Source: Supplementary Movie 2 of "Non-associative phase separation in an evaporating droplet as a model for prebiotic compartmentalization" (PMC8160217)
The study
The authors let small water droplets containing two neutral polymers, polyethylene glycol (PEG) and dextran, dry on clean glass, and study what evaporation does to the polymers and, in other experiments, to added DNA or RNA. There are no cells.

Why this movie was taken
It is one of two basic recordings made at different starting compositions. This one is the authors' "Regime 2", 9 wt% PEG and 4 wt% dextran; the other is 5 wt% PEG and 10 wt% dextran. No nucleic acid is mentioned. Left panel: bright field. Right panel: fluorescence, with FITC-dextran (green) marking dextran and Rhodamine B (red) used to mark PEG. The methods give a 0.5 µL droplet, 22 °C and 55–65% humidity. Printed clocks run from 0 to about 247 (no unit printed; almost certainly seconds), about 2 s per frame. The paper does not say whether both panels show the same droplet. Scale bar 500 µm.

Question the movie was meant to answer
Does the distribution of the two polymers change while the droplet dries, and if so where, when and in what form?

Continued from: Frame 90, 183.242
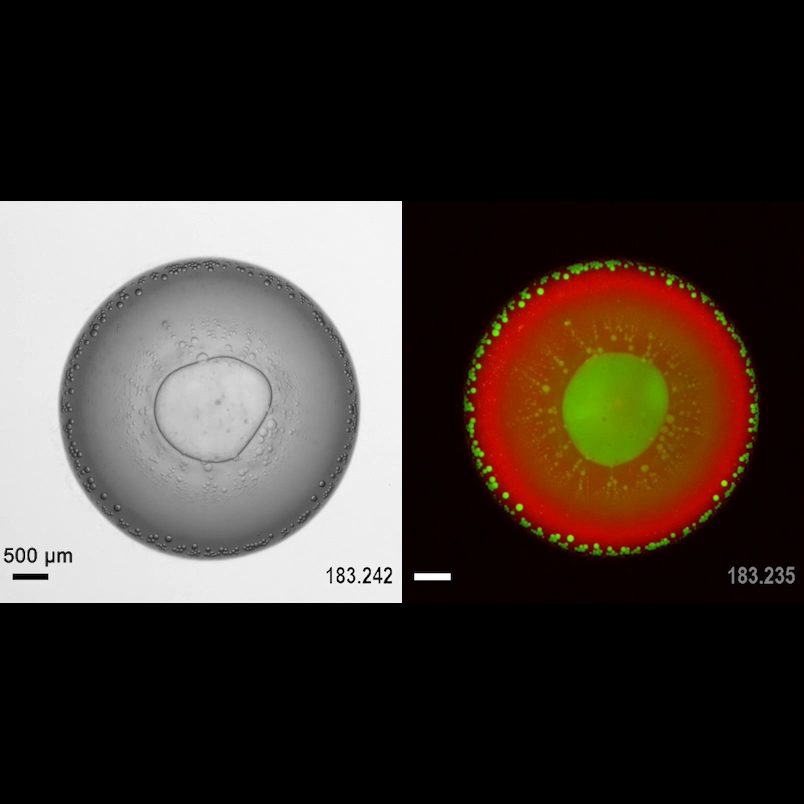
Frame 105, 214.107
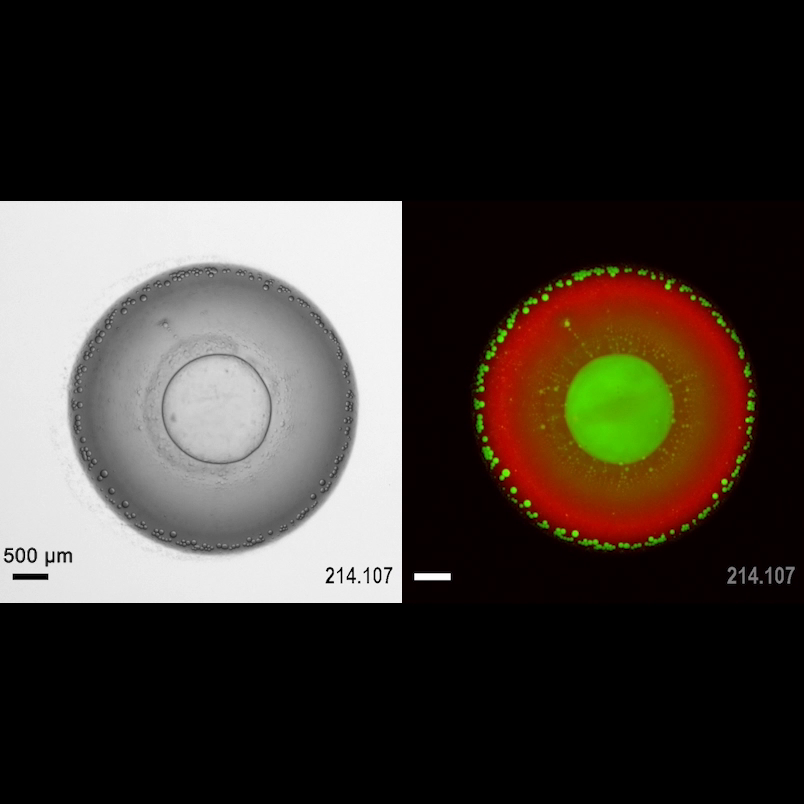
The separated dextran has settled into a single, nearly round central drop. It takes up its last large neighbours by about 198 s, then relaxes from an irregular outline to a circle about 1.5 mm across, so interfacial tension still sets its shape. Its footprint stays nearly constant while FITC-dextran brightens by roughly a quarter, more than in the rim beads, and Rhodamine B inside it falls by about a fifth while the belt hardly changes. Illumination or thickening alone would not give these opposite trends, so the core is probably becoming richer in dextran as it loses water. A dimmer diagonal band suggests incomplete mixing or a thinner middle.

The core remains fluid: a speck inside it, probably the engulfed one, drifts about 0.6 mm from the centre towards one side. Beside it, a round dextran-poor spot with a clear bright-field outline grows darker, then vanishes within about 2 s near 199 s, as a liquid inclusion or bubble might if it merged with its surroundings or burst.

Supply to the core is dwindling but not over. Between about 201 and 210 s one small, faint bead crosses the Rhodamine B-rich belt, speeding from about 25 to 100 µm/s, and a satellite held at one place outside the core slowly brightens. The rim clusters persist. The contact line retreats unevenly, up to 0.15 mm, and now leaves a faint residue without obvious FITC-dextran, possibly dried PEG-rich film.

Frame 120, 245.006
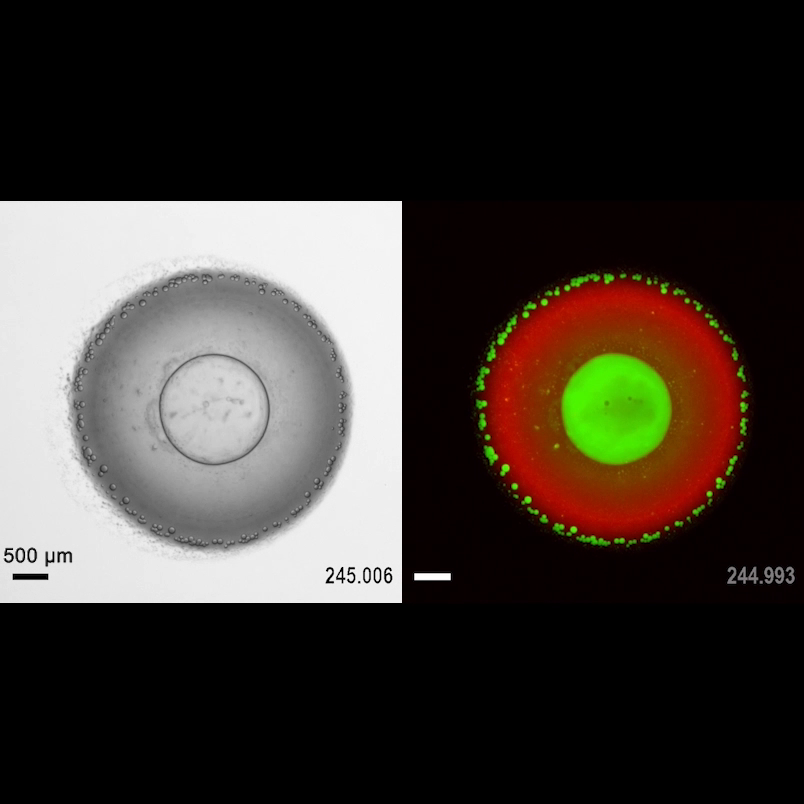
The dextran core has stopped gaining area and is now changing internally. Its footprint stays about 1.5 mm across, yet its FITC-dextran signal brightens, strongest in a band inside its boundary. Capture of a few small satellites cannot easily explain this, so the drop is probably concentrating as it loses water, or thickening. The dim diagonal band becomes a compact off-centre patch, perhaps a thinner region or one less rich in dextran.

New small, round, dextran-poor spots appear in that patch: one faintly by 218 s, a second by about 230 s, both growing clearer, like the earlier spot that vanished near 199 s. Bright field also shows more inclusions there. They could be PEG-rich liquid expelled as the core dries, but Rhodamine B does not visibly rise in spots this small, and trapped bubbles or surface dimples would look similar.

The fine satellites and radial tracks thin out, probably absorbed. The satellite that had been held outside the core for over 40 s lets go near 217 s, moves inward at more than 100 µm/s and joins the core within about 6 s, leaving a fading streak; supply is residual, not ended. The rim clusters persist and follow the retreating contact line; the diameter falls 0.1–0.2 mm, leaving more residue outside.

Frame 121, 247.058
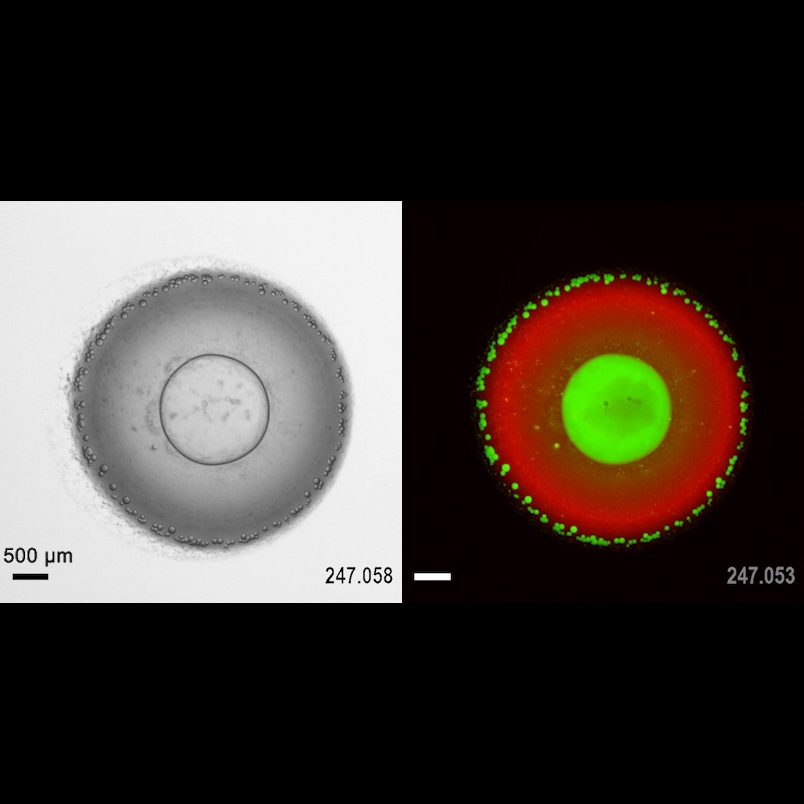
The three-part arrangement barely changes in this last 2 s: a single dextran-rich core, a Rhodamine B-rich, probably PEG-rich belt, and dextran-rich beads at the rim. The core boundary and contact line hold their positions, and touching rim beads do not fuse. A satellite about 0.2 mm outside the core also stays in place, unlike the one that recently moved at over 100 µm/s. Inward flow there is probably weak now, though this satellite could be stuck to the glass, as that one seemed to be before it let go.

Fine dextran puncta still surround the core, so a little separated dextran remains uncollected. Inside the core, the dextran-poor spots persist and shift by no more than about 15 µm, while the bright-field inclusions look rearranged; this fits slow internal flow, but focus could contribute.

The movie thus shows demixing beginning near the edge and dextran gathering centrally through transport and coalescence. It ends before the droplet dries, and PEG's location remains inferred from Rhodamine B.

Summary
This cell-free droplet works as a drying-driven sorter: water loss pushes PEG and dextran past their mixing limit, and flow and interfacial tension then gather the dextran-rich liquid. The settled droplet looks nearly uniform at 2 s, apart from a dextran-dominated periphery with a few faint edge specks. Dextran-rich droplets are faint near the edge by 4 s and clear by 8–12 s, probably because the thin margin concentrates fastest.

By 43 s, one population is moving inward at 25–35 µm/s and coarsening, while another stays as beads at the rim. A Rhodamine B-rich, probably PEG-rich belt widens between them. From about 35 s, individual rim beads cross it, at up to about 200 µm/s, probably carried by surface-tension-driven flow; crossings become rare after about 155 s, with a faint one still seen at 201–210 s. About four main drops remain at 148 s. They fuse by 183 s and round into a 1.5 mm core by 214 s. The core then keeps brightening in FITC-dextran without growing; between 183 and 214 s, Rhodamine B inside it falls. Meanwhile the droplet shrinks from about 5.6 mm (12 s) to 3.8 mm (247 s), leaving residue outside.

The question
Yes, the distribution changes; the movie answers this clearly for dextran and partly for PEG. Dextran first separates as peripheral droplets (8–12 s), becomes an inward-moving population plus rim beads that feed it (35–155 s), and ends as one central drop with beads still at the edge (183–247 s). Matching bright-field interfaces rule out a purely fluorescent artefact. PEG appears enriched in the belt between them, most evident at 131–247 s, and the opposite FITC-dextran and Rhodamine B trends in the core fit this; but Rhodamine B is an indirect marker, and thickness and illumination also affect its brightness. The smooth gradients at 0–12 s are therefore inconclusive. Flow is supported by tracked drops, but its cause is not shown; in other work, PEG gathering at a drying edge drives an inward Marangoni flow (PMC5428518). The movie ends before complete drying.

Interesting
1. Rim beads touch for long periods without visibly fusing, whereas inner drops merge and round within seconds. Yet single beads repeatedly leave the rim and join inner drops. Rim beads may be more concentrated and viscous, or separated by slowly draining PEG-rich films. The contrast is certain, the cause is not. Bead-tracking microrheology, photobleaching recovery and raised humidity could test it.

2. Dextran-poor spots appear inside the merged core from about 165 s. One grows clearer and vanishes near 199 s; others form from about 218 s and persist to 247 s. They could be PEG-rich liquid trapped by fusion or expelled during drying, giving short-lived nested compartments, but bubbles or surface dimples are possible, and Rhodamine B does not visibly rise in them. The companion Regime 1 recording favours liquid: its core holds many such spots, the larger ones brighter in Rhodamine B, which merge and then largely disappear. My confidence is low to moderate. Confocal sectioning with covalently labelled PEG would distinguish these.

3. A speck was first overrun by a dextran drop (76–88 s) without moving, then dragged at its trailing edge and apparently engulfed by about 113 s, and carried through later fusions, while dextran signal stayed uneven after mergers. Such drops might therefore collect particles and briefly preserve differences between merged contents. Confidence is moderate for capture and lower for slow mixing. Tracer particles and drops carrying two differently labelled dextrans could test both.

